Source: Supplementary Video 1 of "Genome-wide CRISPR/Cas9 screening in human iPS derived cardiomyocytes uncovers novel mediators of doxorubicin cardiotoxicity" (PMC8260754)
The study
The authors infect human induced pluripotent stem (iPS) cells with a pooled lentiviral library carrying Cas9 and guide RNAs (about 75,000 guides, about 19,000 genes), select with puromycin, expand, differentiate them into cardiomyocytes, and screen for genes that affect doxorubicin toxicity.

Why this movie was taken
It is part of the checks on whether carrying the library alters the cells, alongside pluripotency markers, proliferation and cardiac marker proteins. From the text, it shows library-infected iPS cells after cardiomyocyte differentiation; the caption gives only the video's name, so this is inferred. No doxorubicin is mentioned for it. Single greyscale panel of a dense cell layer, apparently label-free transmitted light (not stated); no fluorescent marker is mentioned. The black corners at left are outside the imaged field. No clock, scale bar or labels; frame interval and magnification are not given. The file has 341 frames, about 170 distinct, so many are repeats.

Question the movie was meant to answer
After infection with the library and differentiation, do the cells show cardiomyocyte-like physical behaviour, and if so, where in the field and with what timing?

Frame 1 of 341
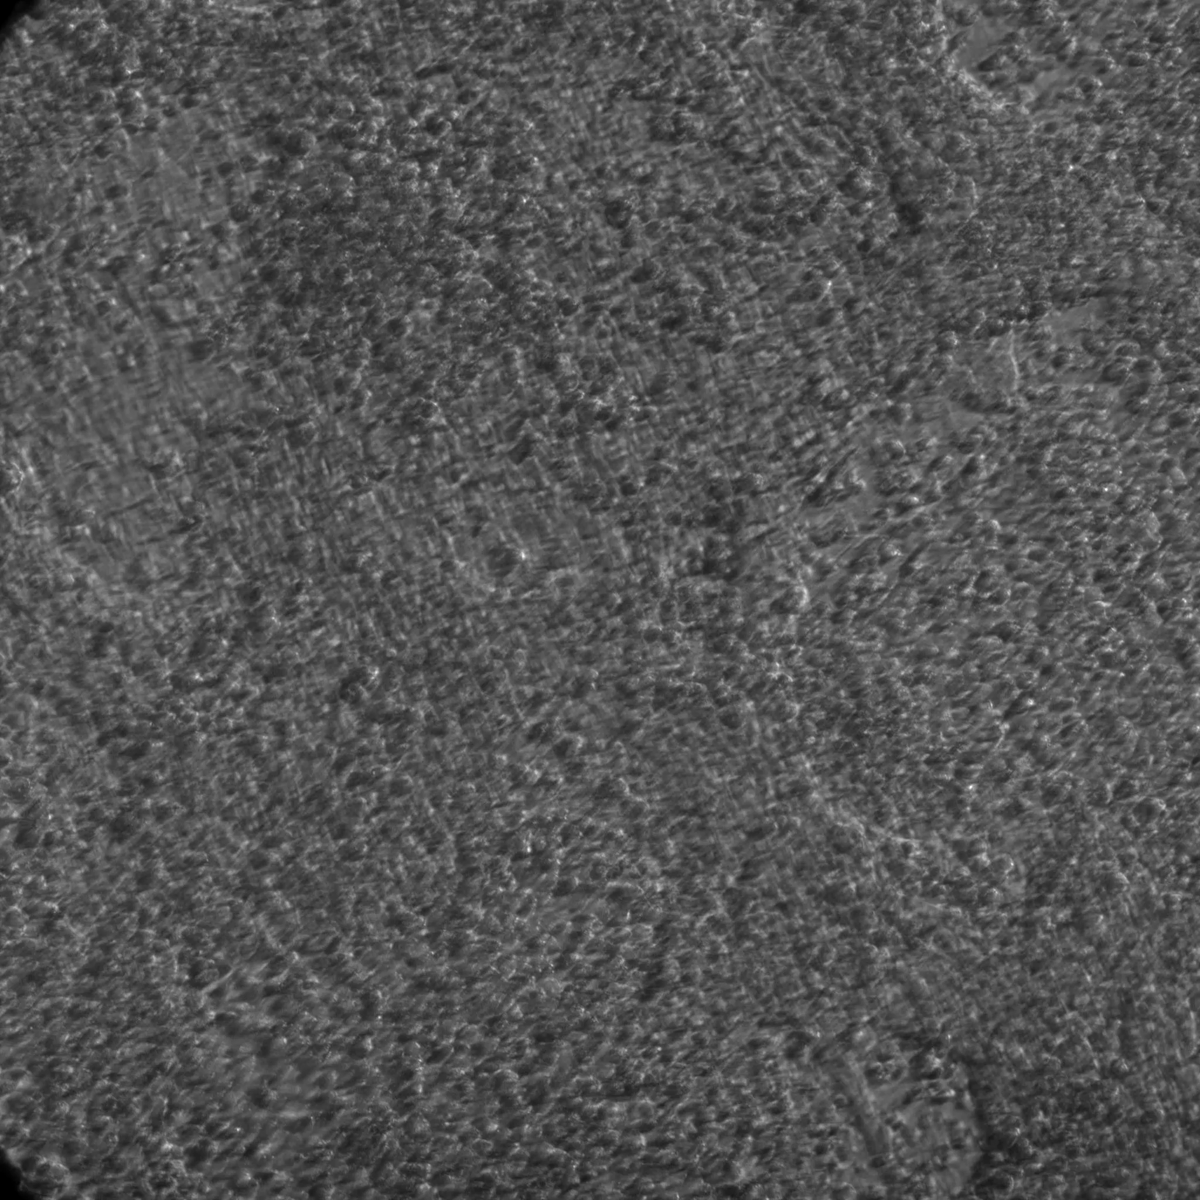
These iPS cells carry Cas9 and a mixed pool of guides, so each cell may have lost a different gene, and they have probably been taken through cardiac differentiation. If it worked, the cells should have built sarcomeres, calcium-handling machinery and gap junctions. In cardiomyocytes generally, an action potential opens L-type calcium channels, the entering calcium releases more from the sarcoplasmic reticulum, and myosin pulls on actin until calcium is pumped away. Immature iPS-derived cardiomyocytes often pace themselves, and connexin channels pass the excitation on, so a well-coupled sheet contracts almost together. The movie therefore tests function: a beat would require excitation, calcium release and sarcomeres all to work despite the library.

The cells have formed a nearly continuous, crowded layer, dense enough for neighbours to be coupled mechanically and electrically. It is uneven: most areas are packed with small rounded bodies, while smoother patches near the left and upper right are probably flatter cells or thinner areas, possibly non-myocytes. Right of centre, elongated, roughly parallel streaks suggest cells or matrix aligned under tension. Contrast comes from cell thickness and edges, so sarcomeres and cell identity are unresolved. A single frame cannot tell whether the tissue is resting or contracting; displacement followed by return will be the evidence.

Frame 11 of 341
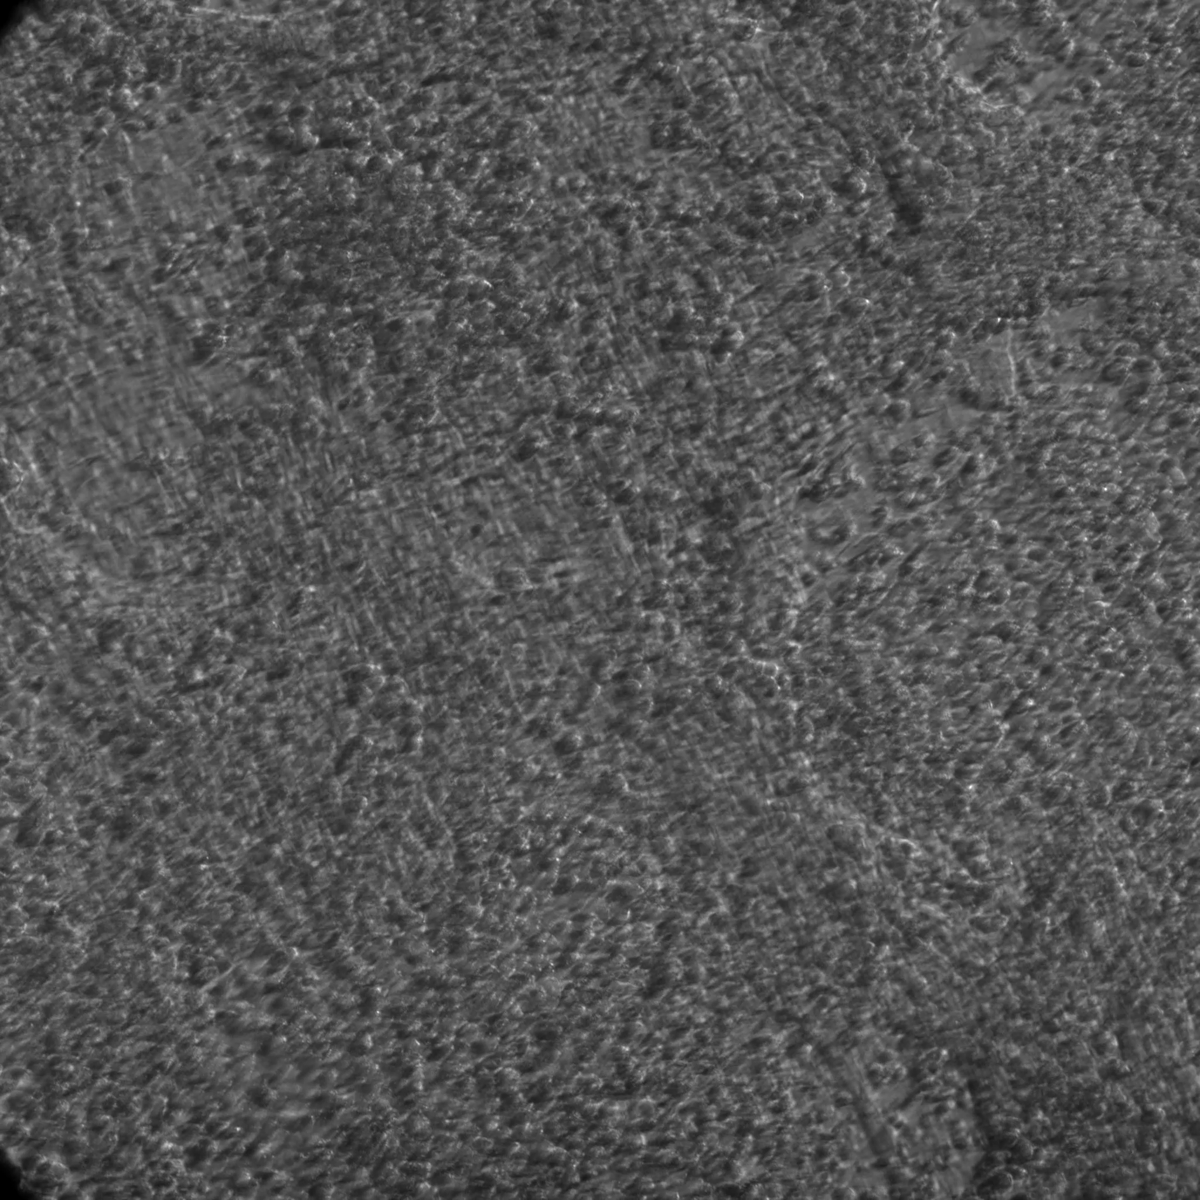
Two parts of the layer shorten one after the other, which is what excitation passing between contractile regions would produce, though only recoil will confirm a beat. By frame 5 the cells of the patch at lower right have drawn together, along with a small group just right of centre. They tug the rounded body near the centre slightly toward them, while the upper-left cells are still at rest. By frame 10 the central and upper-left cells have shortened as well and pull the other way: the rounded body can no longer be picked out and its neighbours have rearranged as a group. The broad area farther right of centre does not move, and the thread-like edge in the smooth patch and the lower-left streaks move only slightly, so the whole dish did not shift.

Probably, myocytes at lower right fire first and gap junctions carry excitation to the central group, although contraction order need not match electrical order in such sheets (PMC7511828). Thickening cells would also leave the focal plane, which could explain why some changed appearance. Crawling would not be expected to rearrange so many cells together and in sequence, but without a time scale I cannot judge speed. The quiet areas could be non-contractile, or simply not yet activated.

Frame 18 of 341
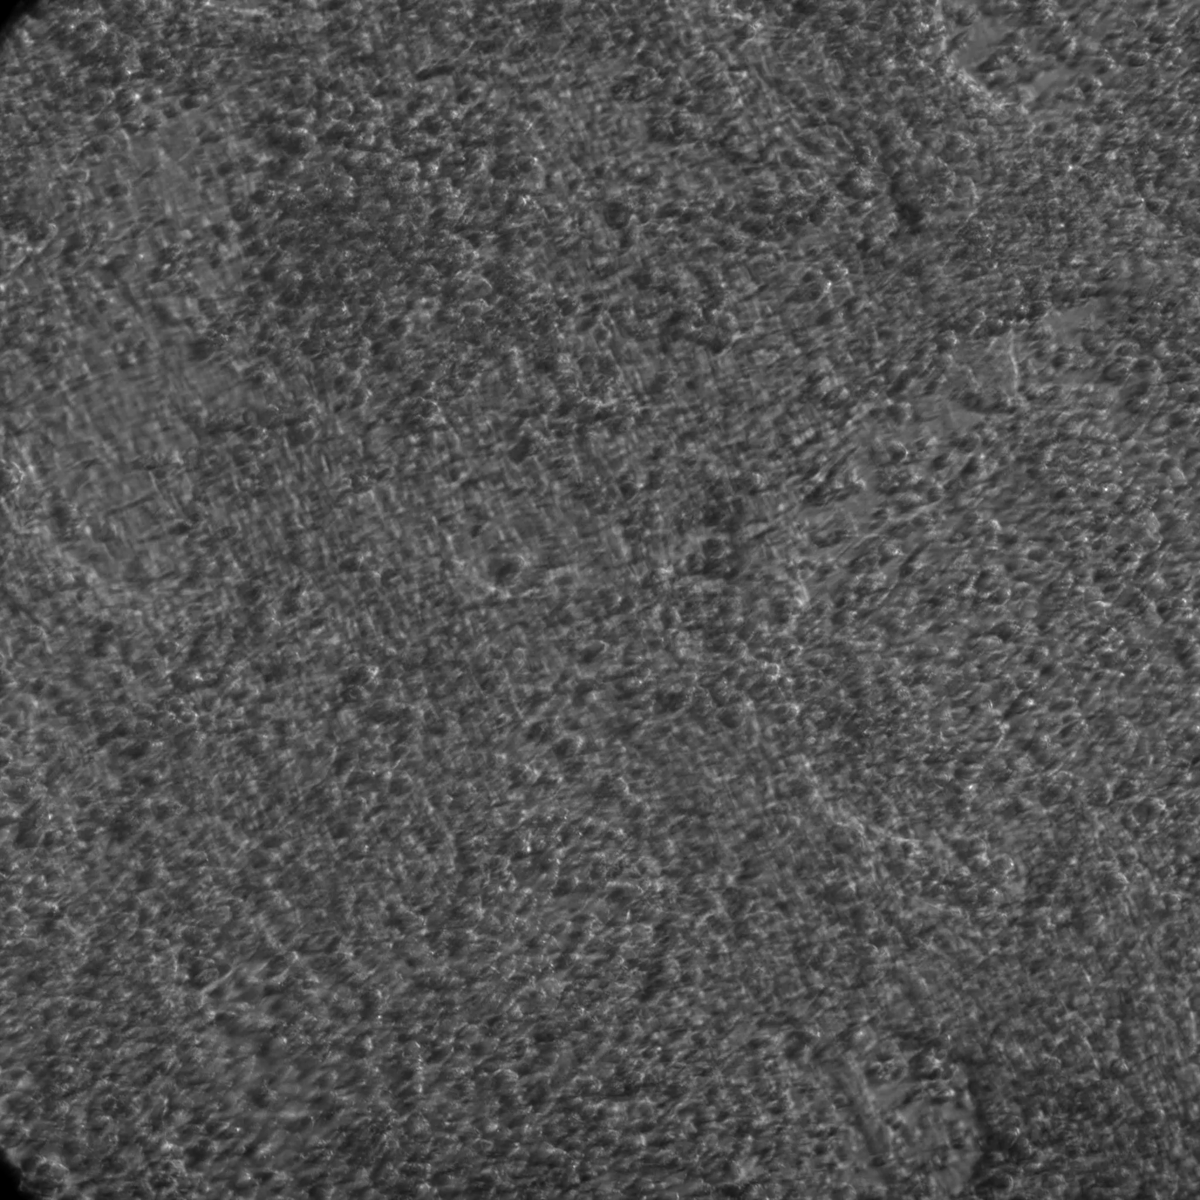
The cells relax in the order in which they contracted, which supports reading the earlier deformation as a beat. By frame 14 the lower-right patch is back near its starting shape while the central and upper-left cells are still mostly shortened. By frame 18 they too have largely recoiled: the rounded, bright-edged body is recognisable again and the cells around it regain distinct outlines, with the smooth patch at left the last to settle. The thread-like edge at right and the lower-left streaks again hardly moved, so a shift of the dish or a field-wide focus change is unlikely.

Relaxation in cardiomyocytes generally follows calcium removal by SERCA into the sarcoplasmic reticulum and by sodium-calcium exchange out of the cell; myosin then releases actin, and stretched titin, matrix and neighbours pull the cells back. That probably applies here, though calcium is not imaged. Displacement followed by return, first at lower right and then in the centre, looks like one beat spreading across two territories. A repeat is needed to show rhythm, and the broad area right of centre has still not shown clear contraction.

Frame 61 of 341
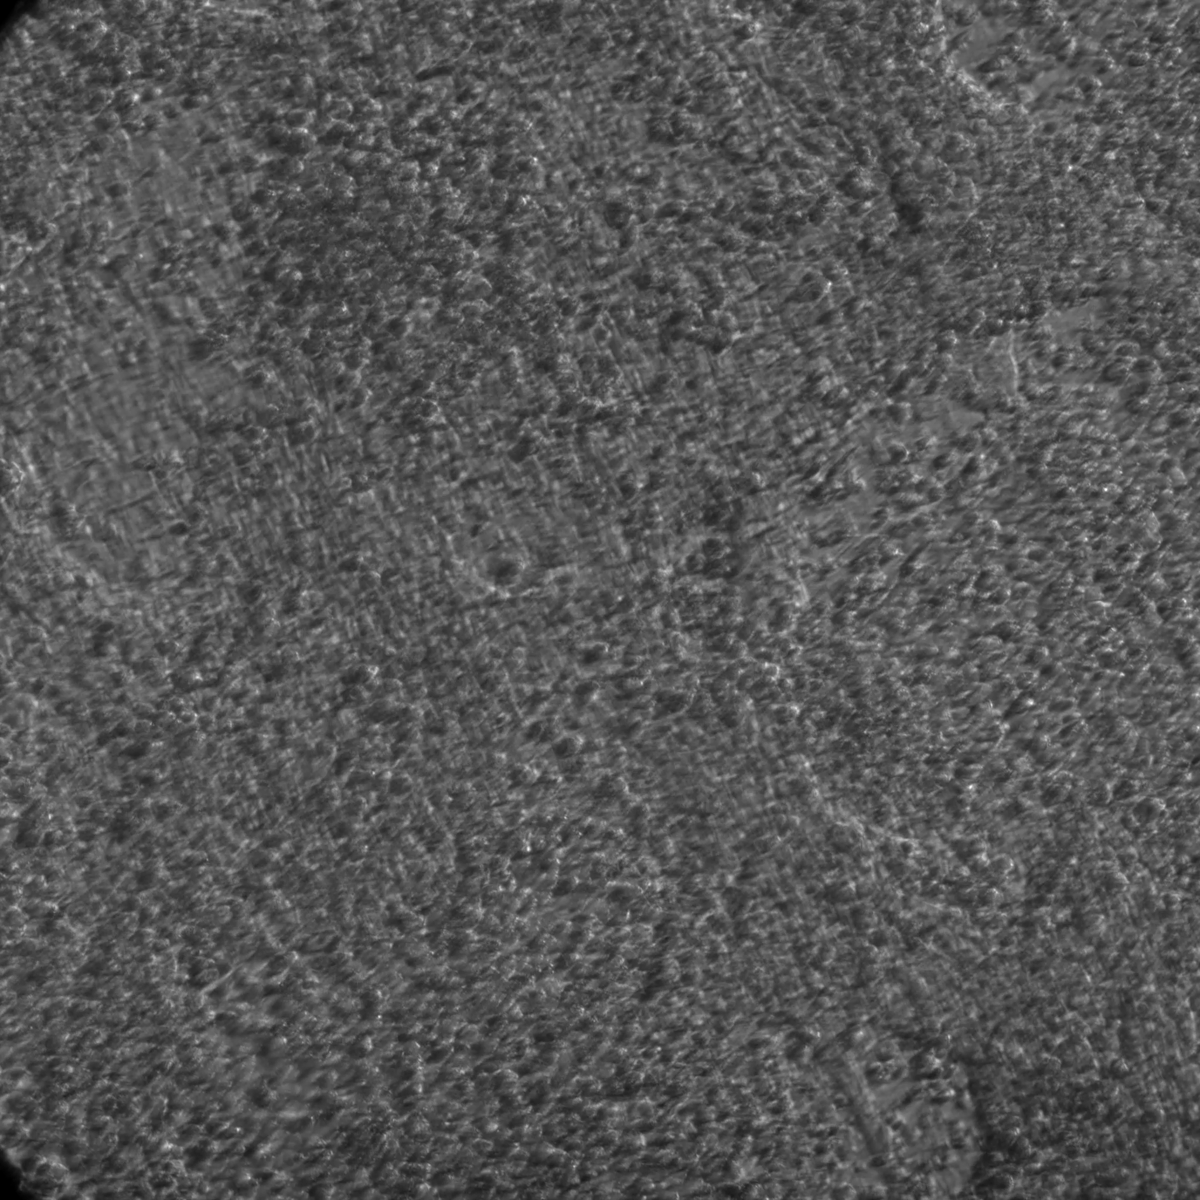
The layer is beating repeatedly, and each beat follows the same route. The cells rest until about frame 26. The lower-right patch and a group just right of centre shorten by 27, the central and upper-left cells by 31; the lower-right patch has recoiled by 35 and the centre by 40. The sequence repeats with the lower-right patch at 48 and the centre at 52, and by 61 the centre has largely relaxed. Each time the rounded central body is first tugged toward the lower right, then fades, then reappears in almost the same place, so the tissue returns elastically with no visible net rearrangement.

Both territories recur about every 21 to 22 file frames. The movie holds each image for four or five file frames, so a cycle is only about five images and differences of a few frames are within sampling error.

Such regularity without any described stimulus probably reflects self-pacing. In iPS-derived pacing cells, HCN current helps depolarise the membrane to threshold (PMC8245366), and calcium release from internal stores can assist. The repeated lead by the lower-right patch suggests that the pacing cells lie there or beyond it, and that the centre is driven through gap junctions. The thread-like edge and lower-left streaks still barely move.

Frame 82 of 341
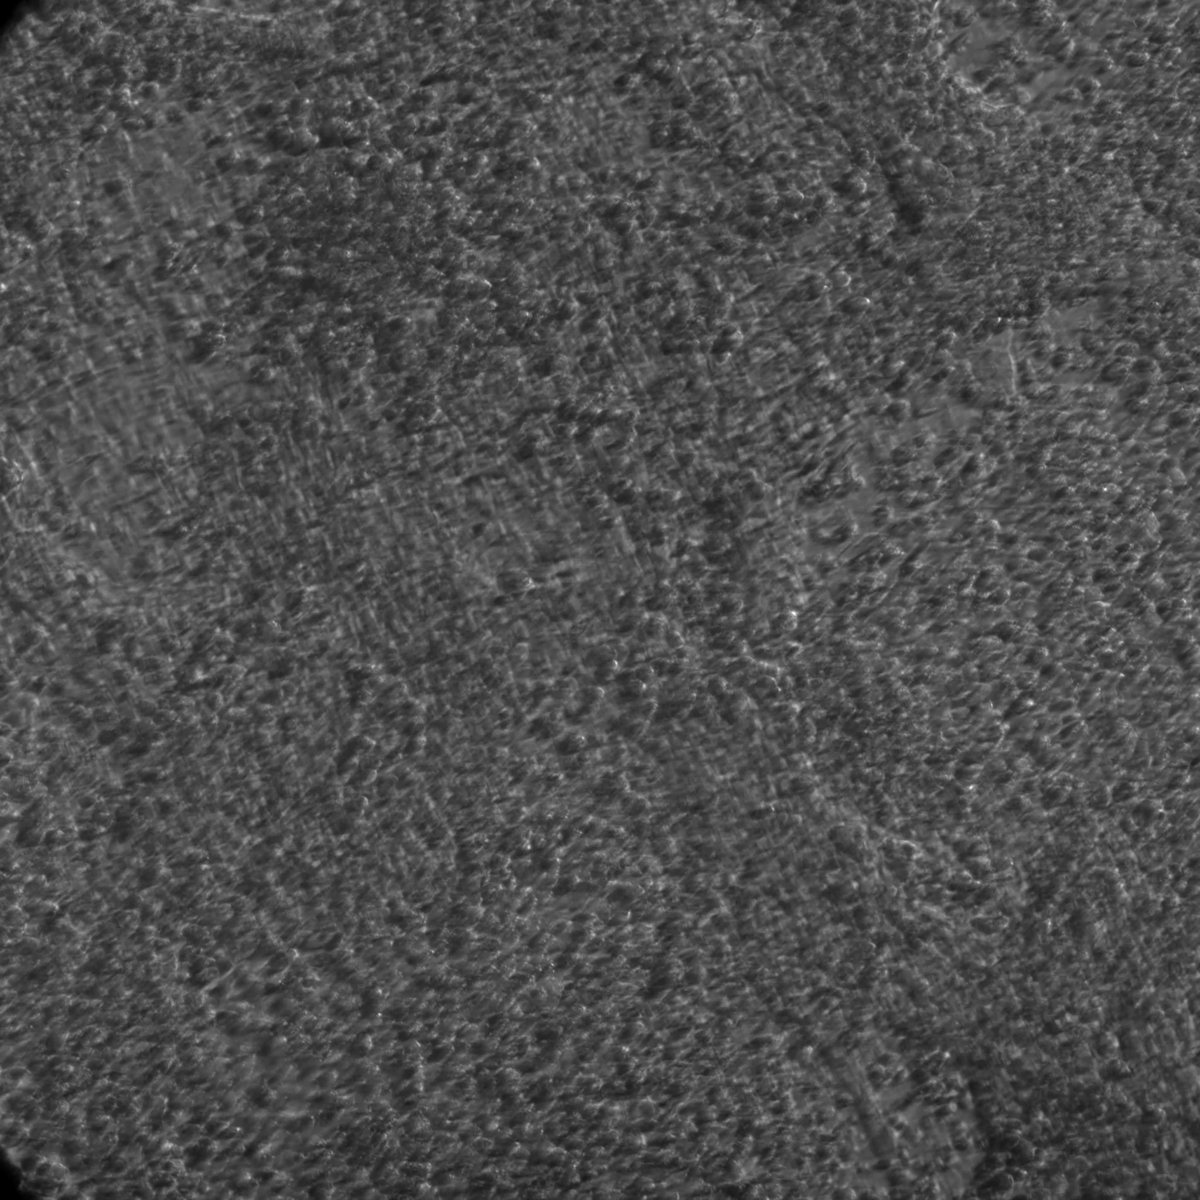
The lower-right patch beats on time, but the central cells do not follow it as before. Recoil of the previous beat is complete by frame 65. At 70 the lower-right patch and the group just right of centre have shortened exactly as in earlier beats, tugging the rounded body toward them. In those beats the centre had contracted by the next image; here, at 74, the lower-right patch is already half recoiled and the central and upper-left cells are still relaxed. They contract only by 78, about 26 file frames after their last beat instead of 21 to 22. By 82 the lower-right patch has shortened a second time, only about 13 file frames after its first, while the centre stays contracted and the rounded body remains a blurred, distorted shape.

Probably the impulse from lower right was blocked or badly delayed on its way to the centre. The centre then either received it late or fired from its own pacing cells, and the excitation travelled back to re-excite the lower-right patch, which had had time to recover. Contraction alone cannot separate these routes. The double beat does argue that the lower-right patch contracts by itself rather than being pulled by the centre. The thread-like edge and lower-left streaks still hold.

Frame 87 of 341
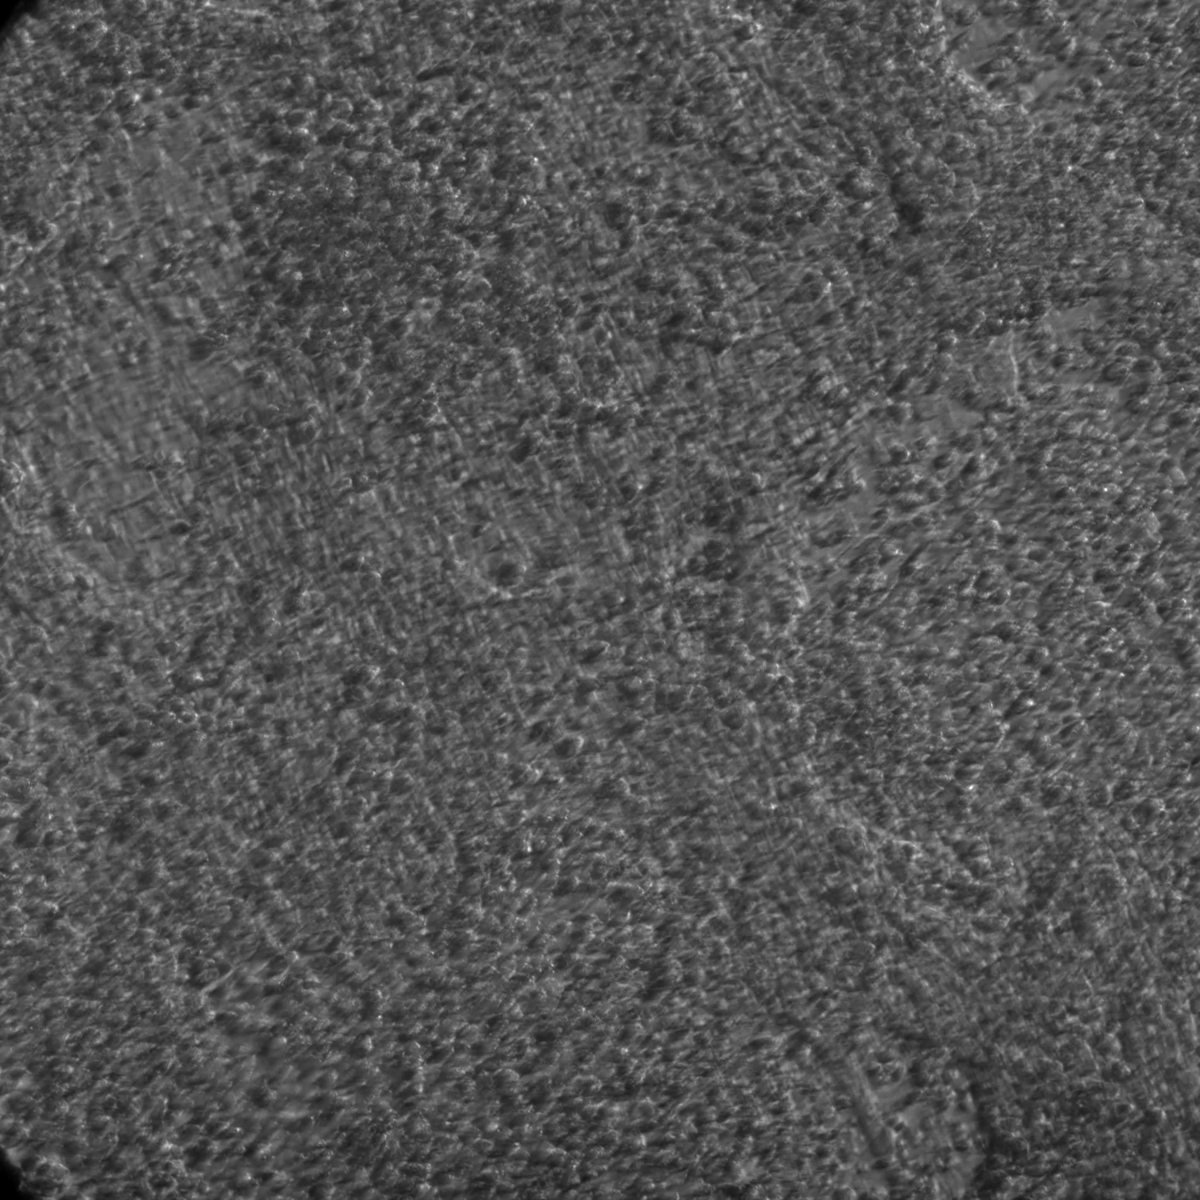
Both territories release together, ending the double beat. The layer is unchanged to frame 86 because one image is held, so no sustained tension can be read from that stretch. By 87 the central and upper-left cells have recoiled most of the way: the rounded body regains its dark centre and bright rim, the cells around and above it shift back together, and the ring-like cell in the patch just to the right loses its clear outline. The lower-right patch is still about a third shortened, so it is no longer the first to relax. That fits its second, late contraction having been triggered from the centre.

Falling calcium probably lets myosin release actin in both groups at nearly the same time, but with one image of change the recoil speed cannot be read as SERCA's rate of calcium uptake. The ring-like cell may contract itself or be pulled by coupled neighbours. The thread-like edge farther right and the lower-left streaks stay in place, so this remains tissue recoil rather than a dish shift.

